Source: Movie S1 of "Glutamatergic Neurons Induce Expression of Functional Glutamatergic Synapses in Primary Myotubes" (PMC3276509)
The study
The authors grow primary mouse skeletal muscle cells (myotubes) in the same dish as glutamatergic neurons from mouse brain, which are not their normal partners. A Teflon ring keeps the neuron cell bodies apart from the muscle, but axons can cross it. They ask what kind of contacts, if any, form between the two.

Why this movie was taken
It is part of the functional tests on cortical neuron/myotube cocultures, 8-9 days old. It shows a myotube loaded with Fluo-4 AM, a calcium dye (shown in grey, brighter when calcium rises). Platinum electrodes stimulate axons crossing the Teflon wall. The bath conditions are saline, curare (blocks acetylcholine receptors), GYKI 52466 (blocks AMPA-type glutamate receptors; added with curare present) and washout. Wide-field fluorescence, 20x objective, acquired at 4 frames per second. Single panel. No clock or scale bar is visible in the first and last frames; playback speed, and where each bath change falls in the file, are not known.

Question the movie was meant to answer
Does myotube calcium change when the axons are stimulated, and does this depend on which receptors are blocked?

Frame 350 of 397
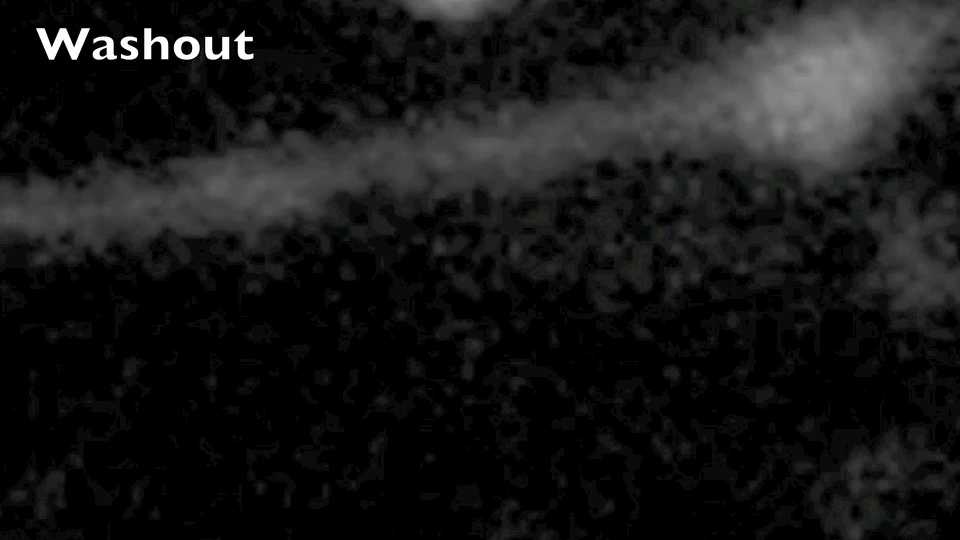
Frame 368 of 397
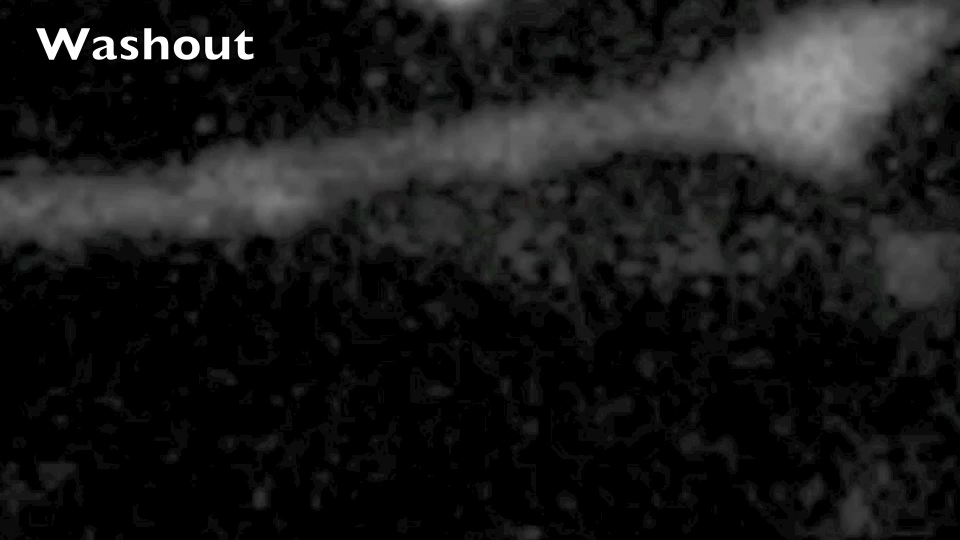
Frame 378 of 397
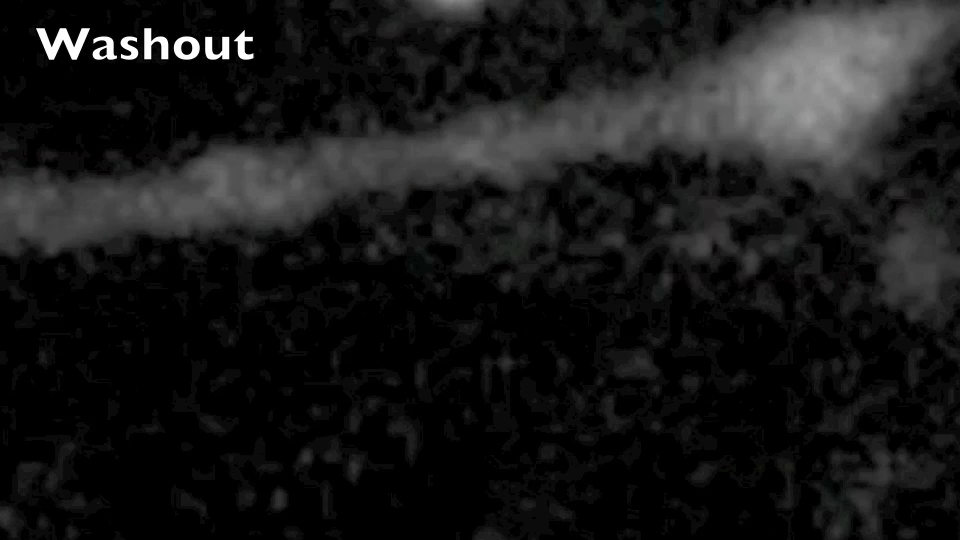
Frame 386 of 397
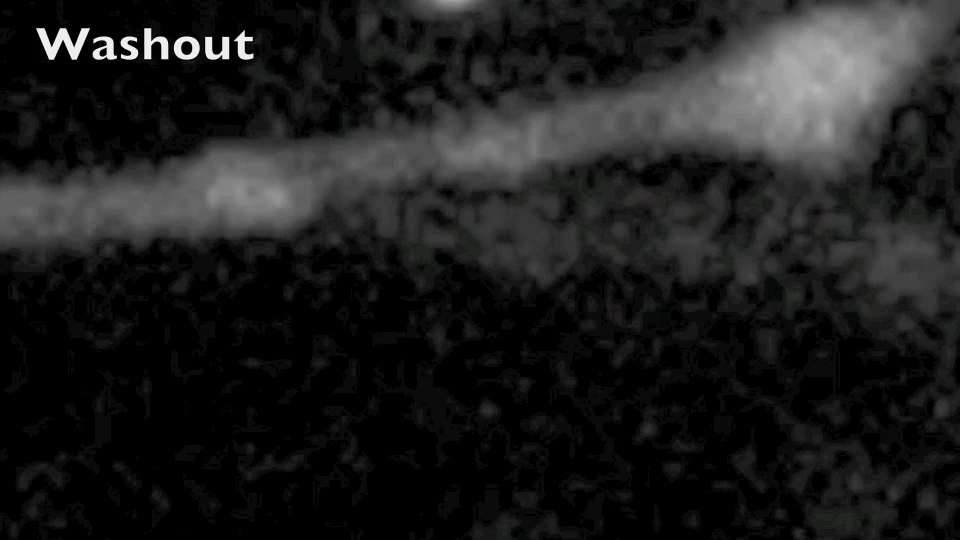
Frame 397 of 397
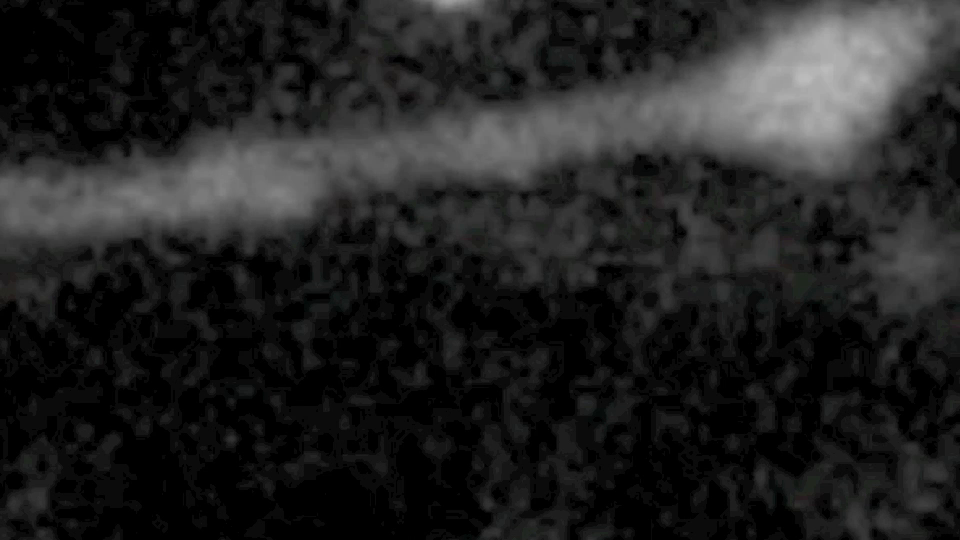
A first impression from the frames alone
Images shown as AMPA-receptor block also serve as a washout clearance tail. Seen (earlier notes and kymograph): the antagonist section is almost entirely four repeated images without a transient, and these reappear at about 360-379 under washout, just before the new transient. Inference: a short stretch between two responses would look silent with or without GYKI 52466. The key pharmacological result is therefore not independently shown here, and no stimulus is marked.

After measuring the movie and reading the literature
Receptor-block footage is four looped images, reused in washout
All 96 frames of the movie section meant to show that an AMPA-receptor blocker silences the muscle cell are four images replayed in a loop, and all four appear again under "Washout" just before a calcium response, so this movie alone cannot show the block.

What cannot be tested comes first: there is no raw recording or stimulus log, and two corrections listed for this paper could not be opened. I can say which images repeat, not where they were recorded.

Movie S1 is meant to show that stimulating cortical axons raises calcium in a myotube, that curare does not prevent this, and that the AMPA blocker GYKI 52466 does. In this one movie of one myotube, all 96 frames from 222 to 317 are four images, A to D, looped. All four return in order under Washout at 360-379, just before a peak seen nowhere else. Grain in the cell-free background settles identity: it sorts 397 frames into 15 images whatever the threshold, with same-image values of at least 0.47 and different-image values of at most 0.11.

The reuse goes further. Frames 109-221, including the curare section, add no image to the six seen in saline, nor do the first two washout transients. Ten of the eleven peaks shown are a single image. Curare resistance and most of the recovery are therefore not independently shown here either.

Where A-D come from is inference. Myotube brightness falls from 97 in the preceding image to 89, 85 and 81, then levels at 81, resembling the decay after the other transient (98, 90, 87). Every one of 11 segments is brighter in A than D, but only 3 fall strictly throughout. Edge landmarks favour the second clip; yet a neighbouring cell's brightness steps down and back up around A-D, and the soma is nearly flat, which argues for a join. I put an interval between two responses at about 65% and real antagonist images borrowed for washout at about 30%. Either way, four consecutive images at 4 frames per second span one second, and the contraction assay, said to share the protocol, pulsed every two seconds. Such a stretch could look silent with or without drug.

The paper's conclusion has other support: Figure 1B plots the block with N = 3, Figure S2 shows GYKI alone, and Movie S2's antagonist footage is distinct and shows no twitches, though S2's saline footage seems to recur under curare and washout. A review describes the same pharmacology in reinnervated rat muscle.

The observation is confirmed and the interpretation partly supported: as a display of block this movie is an edited illustration. That is an artefact of presentation, of low biological interest, and it does not show that the measurements are wrong.

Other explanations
1. A-D are true GYKI images borrowed as a bridge in washout (about 30%). For: the neighbour-cell step on both sides of A-D, the C-D plateau and flat soma. Against: the A-C fall matches X and ordinary decay; but a drug recording begun just after the last response could also fall. Not excluded.
2. Focus shift or bleaching, not calcium, causes the fall (about 15%, overlapping with 1). For: haze beside the tube also falls, 24.8 to 14.3. Against: the first loop shows a comparable drop after its peak. Not separately tested.
3. Compression or held frames mimic identity: rejected, same-image grain at least 0.47, different-image at most 0.11.
4. Independent recordings that look alike: rejected on the same numbers.

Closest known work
PMC3276509 (source, opened): nearest paper. Same movie and pharmacology; reports the AMPA block with separate plots. What remains is only the observation that Movie S1's antagonist images are looped and reused. PMC6770210 (review, passages read): glutamatergic reinnervation of rat muscle, insensitive to nicotinic and sensitive to AMPA blockers; supports the biology, nothing on this movie. PMC13558592 (listing only): general detection of duplicated video frames. PMC3315387 and PMC3315388 (corrections): could not be opened.

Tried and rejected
Whole-image clustering at 0.90 split re-encoded copies into 27 groups; grain grouping gives 15. X as a blend: weights diffuse and its grain matches no other image, so it is separate. My earlier "falling staircase" came from one region; tested along the tube it holds strictly in 3 of 11 segments, so I narrowed it. My earlier statement that no correction was found was wrong: the paper's record lists two. Global shift estimates did not order the clips. Phase correlation failed in a check and was not rerun; a check returned nothing and was rerun as a check. Movie S2: saline-to-curare noise correlation 0.514 at offset 168 and washout-to-curare 0.523 at 444, versus 0.147 one cycle later within curare and 0.870 for adjacent frames. This favours replay, but is not frame-exact and was sampled from every second frame.

